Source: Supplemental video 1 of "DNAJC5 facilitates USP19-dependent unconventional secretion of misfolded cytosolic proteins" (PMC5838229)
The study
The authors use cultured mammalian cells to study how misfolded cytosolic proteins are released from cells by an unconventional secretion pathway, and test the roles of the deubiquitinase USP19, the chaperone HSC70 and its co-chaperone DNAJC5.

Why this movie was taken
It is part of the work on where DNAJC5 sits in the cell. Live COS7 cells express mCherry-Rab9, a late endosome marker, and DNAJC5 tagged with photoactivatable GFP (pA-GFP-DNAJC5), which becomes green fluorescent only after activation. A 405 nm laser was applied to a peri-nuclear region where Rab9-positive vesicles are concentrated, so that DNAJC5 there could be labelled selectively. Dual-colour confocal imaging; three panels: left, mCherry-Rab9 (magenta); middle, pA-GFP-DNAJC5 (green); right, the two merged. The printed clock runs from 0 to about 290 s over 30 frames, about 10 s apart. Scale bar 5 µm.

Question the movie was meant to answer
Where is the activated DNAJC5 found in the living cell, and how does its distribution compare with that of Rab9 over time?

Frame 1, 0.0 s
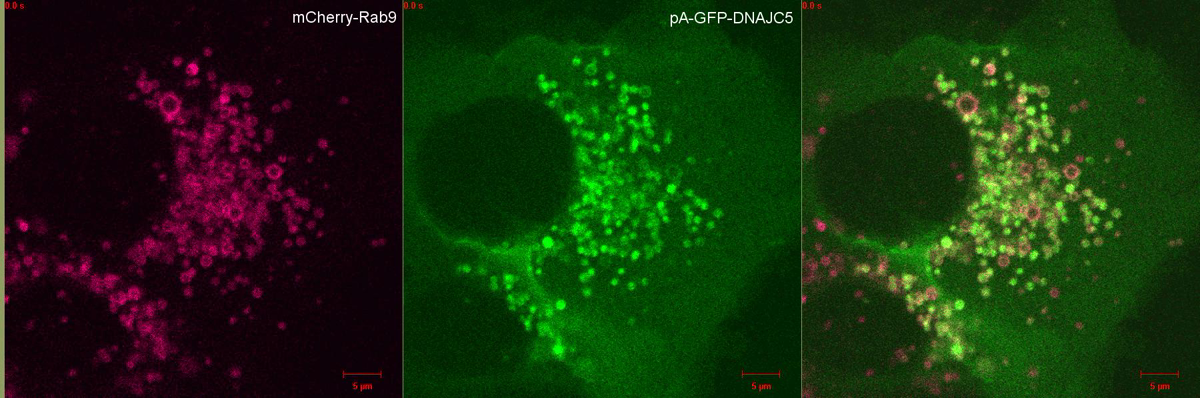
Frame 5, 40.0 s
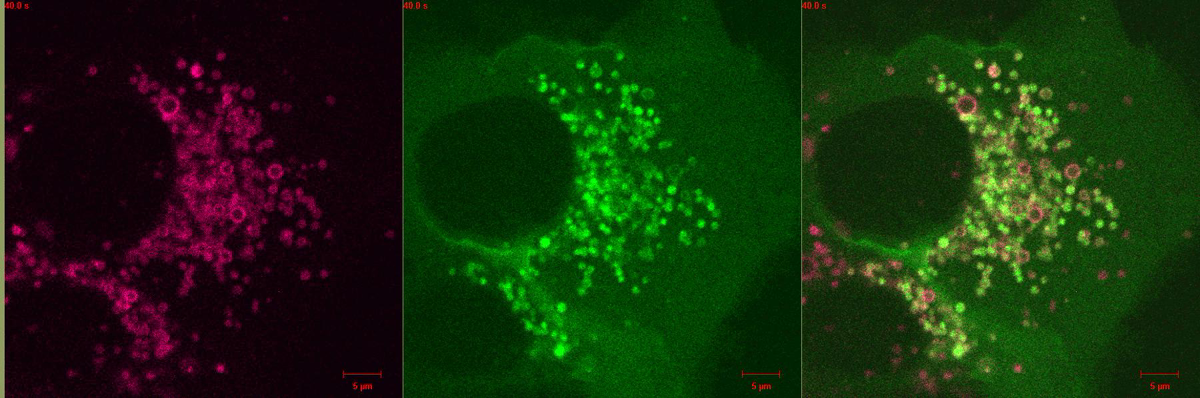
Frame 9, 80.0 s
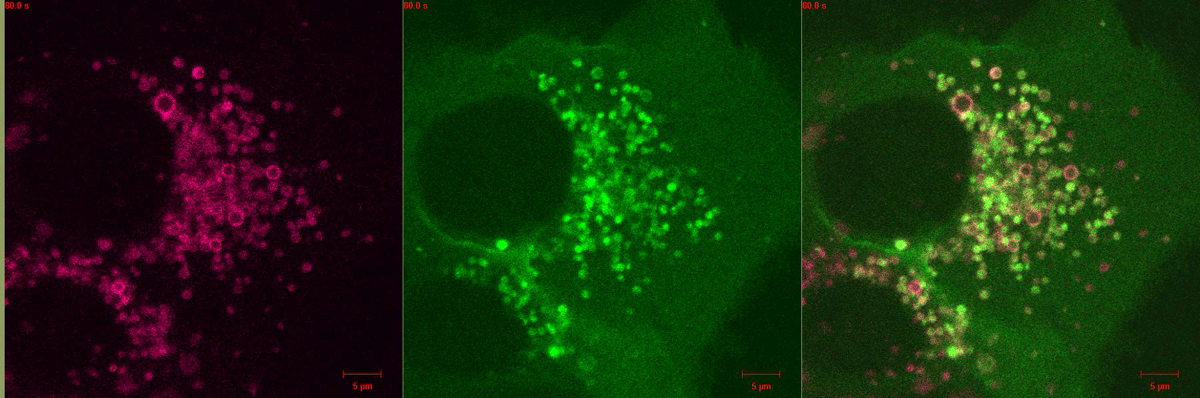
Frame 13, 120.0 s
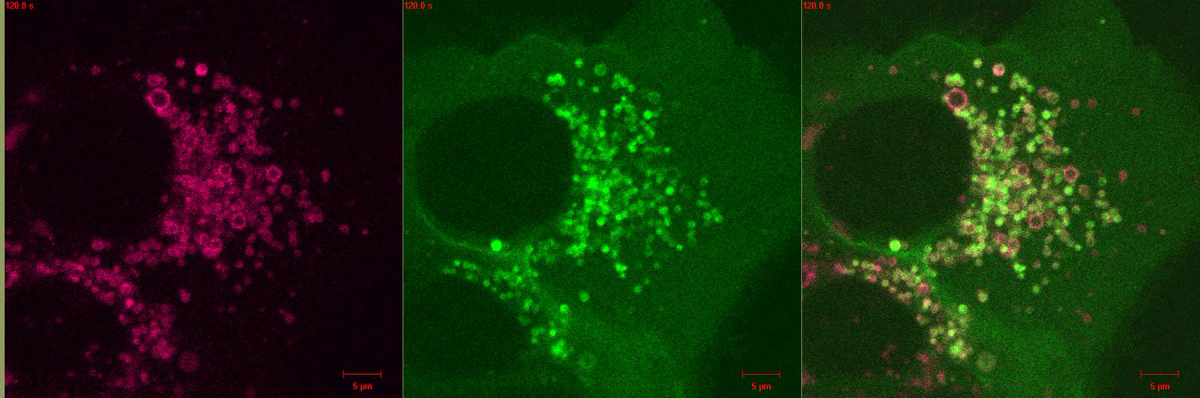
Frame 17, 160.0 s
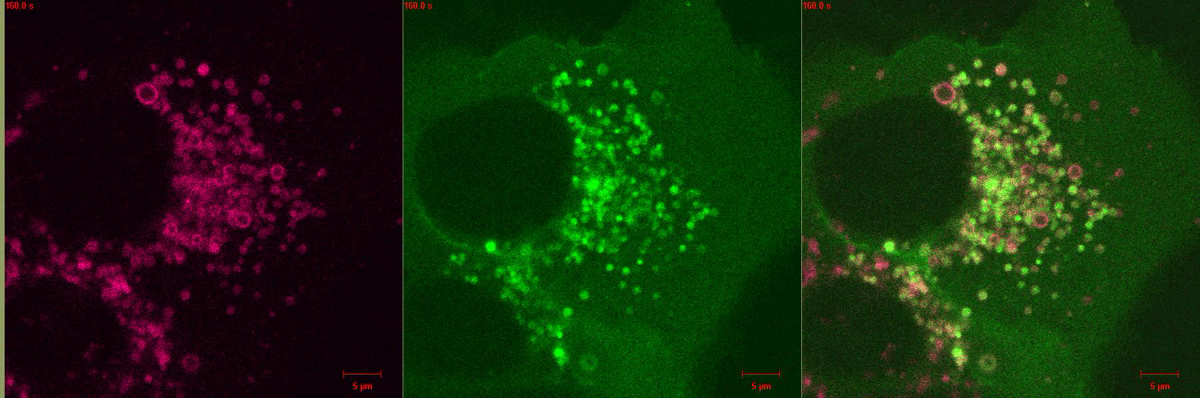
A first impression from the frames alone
Endosome size does not predict the DNAJC5:Rab9 ratio, which suggests distinct endosome classes. Frames: the largest Rab9 ring is Rab9-rich and DNAJC5-poor throughout. A large ring beside the second nucleus, clear from about frame 10 to the end, has weak Rab9 and a matching DNAJC5 ring. Among small vesicles, one compact Rab9-bright vesicle near the largest ring looks relatively DNAJC5-poor, while the compact endosome at the lower nuclear edge is strongly DNAJC5-rich. The ratio therefore varies among both large and small vesicles, so dilution of DNAJC5 over a larger membrane is not a sufficient explanation. The ratios look stable over 290 s. Inference: DNAJC5 loading may depend on endosome identity, maturation stage or origin. Uneven activation is a weaker explanation for vesicles lying inside the labelled area.

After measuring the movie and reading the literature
Neighbouring late endosomes carry different amounts of DNAJC5
In one living cell, Rab9-marked vesicles lying side by side carry different amounts of the chaperone DNAJC5, and the difference holds over minutes; vesicle size explains little of it, although three of the four largest rings measured are poor in DNAJC5.

The test that would settle the claim, whole-cell activation with LAMP1 and a pH probe, cannot be run on this file. What can be said concerns one cell.

The unequal loading is real. Among 214 tracked Rab9 vesicles the DNAJC5:Rab9 ratio varies by SD 1.0 log2 unit, against 0.40 within a vesicle. Crowding accounts for part: equal-ratio vesicles injected into the real core spread by up to 0.43, against 0.78 observed there. None of 480 injected vesicles fell below 0.3, whereas 18 of 183 small vesicles and 3 of 7 rings did. The named examples mostly stand: the largest ring 0.13, the faint ring 0.71, the lower-edge vesicle at least 1.4-2.0.

Three points of the first reading need changing. Size is not wholly irrelevant: 3 of the 4 rings of radius 5.5 px or more are DNAJC5-poor, though 0 of 3 slightly smaller rings are, and the cut-off was chosen after looking. The faint ring is the exception, and small vesicles alone span five-fold, so dilution is insufficient. The bright compact Rab9 vesicle is a poor counter-example, because its red fills the disc while DNAJC5 rings it; luminal mCherry may lower its ratio. And the faint ring's gradual appearance is focus, since both colours brighten together.

Uneven activation explains the edge of the field: the ratio drops from 0.76 to 0.14 across one boundary, as the outline in Fig. 6c predicts. In the core, smooth position explains 12% of the variance, and poor vesicles sit about 2 um from rich ones. Neighbouring ratios and x position still correlate weakly to moderately, so some activation or overlap effect remains. Vesicles beyond the edge did not gain green in 290 s, which is consistent with slow exchange but does not prove it.

The best reading, at about 65%, is that Rab9 marks a mixed late endosome and lysosome population with unequal DNAJC5. Unequal loading is seen; identity, maturation and origin are untested, and the spread is continuous, so distinct classes are not shown. It does not repeat in a testable way: neither other movie has both markers.

The biology is largely expected. The source paper describes Rab9 and LAMP1 pools of DNAJC5 but plots no ratio. The nearest paper, PMC9809949, separates LAMP1-positive and LAMP1-negative DNAJC5 vesicles. What is left is a live single-vesicle measure in one cell.

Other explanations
1. Activation boundary: main cause at the right-hand edge about 80%, inside the core about 15%. Median ratio falls from 0.76 (x 290-315) to 0.14 beyond x 315; Fig. 6c WT shows red-only vesicles outside its outline. Against, in the core: position explains 12% of variance (32% over the field), yet x still correlates with ratio (rho -0.24 to -0.35). The movie's outline is not drawn, and movement before frame 1 is unknown.

2. Size or dilution: minor overall, about 35% as a contributor for the largest rings. For: 3 of 4 rings >=5.5 px are low. Against: ring C, 0 of 3 rings at 4.5 px, and 5.4-fold spread among small vesicles.

3. Luminal red in B (about 55% for B). Red fills the disc while green outlines it, and B's green rim (58) exceeds A, C and E. Red proteins survive lysosomal breakdown better than GFP (PMC9385206, abstract only). Rival: chroma blur or clipping; similar-sized D keeps a slight red central dip.

4. Acid quenching of luminal GFP (about 20% contribution). Untested.

5. Focus. Explains C's appearance; not the low green of A and E, whose red rings are sharp.

6. Crowding and noise. A real contributor: up to SD 0.43, smaller than the core spread of 0.78; it cannot produce the low rings (0 of 240 injected at 4.5-9 px).

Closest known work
PMC9809949 (opened, selected passages; nearest): DNAJC5 in LAMP1-positive and LAMP1-negative perinuclear vesicles, separated by its linker domain and SLC3A2. Same: DNAJC5 vesicles are of more than one kind. Differs: no DNAJC5:Rab9 ratio, size or live persistence on single vesicles in the passages read.

PMC5838229 (source, opened): Rab9 and LAMP1 pools of DNAJC5. Same: heterogeneity. Differs: no ratio or time course.

PMC9876576 (opened, selected passages): DNAJC5-Halo inside Rab5-Q79L enlarged endosomes, diffuse or punctate. Same: DNAJC5 placement varies among large endosomes. Differs: artificially enlarged, no Rab9 comparison.

Abstracts only, background: PMC9385206 (RFP accumulates in lysosomes while GFP is degraded), PMC3931630 (tag artefacts in lysosomes).

Left as new: a live per-vesicle DNAJC5:Rab9 measure in one cell, its persistence, and 3 DNAJC5-poor rings among the 4 largest.

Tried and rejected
- Claim that most large rings are DNAJC5-poor: narrowed. Counted as vesicles it is 3 of 7, all among the 4 largest; the earlier 24 detections were repeats. The Mann-Whitney p 0.006 of a check counts split rings twice and is not used.
- Synthetic floor of SD 0.13: too optimistic; injection in the real core gives up to 0.43.
- First population script returned nothing. A check used regional background and gave SD 1.2-1.4 with at most weak size relations (rho -0.14 to 0.17); like a check it fragments large rings.
- Second-moment size in a check gave weak positive correlations (rho up to 0.28), and so did the uniform synthetic field (0.22), so they are not evidence.
- Template tracks of D, G, I jumped; D retracked, G and I dropped.
- Ring F is negative by one estimator (contaminated surroundings) and 0.09-0.23 by another: low, but its value is uncertain.
- Peripheral Rab9-only vesicles as a DNAJC5-negative class: cannot be told from the activation edge.
- C gaining DNAJC5: rejected, both colours sharpen together.

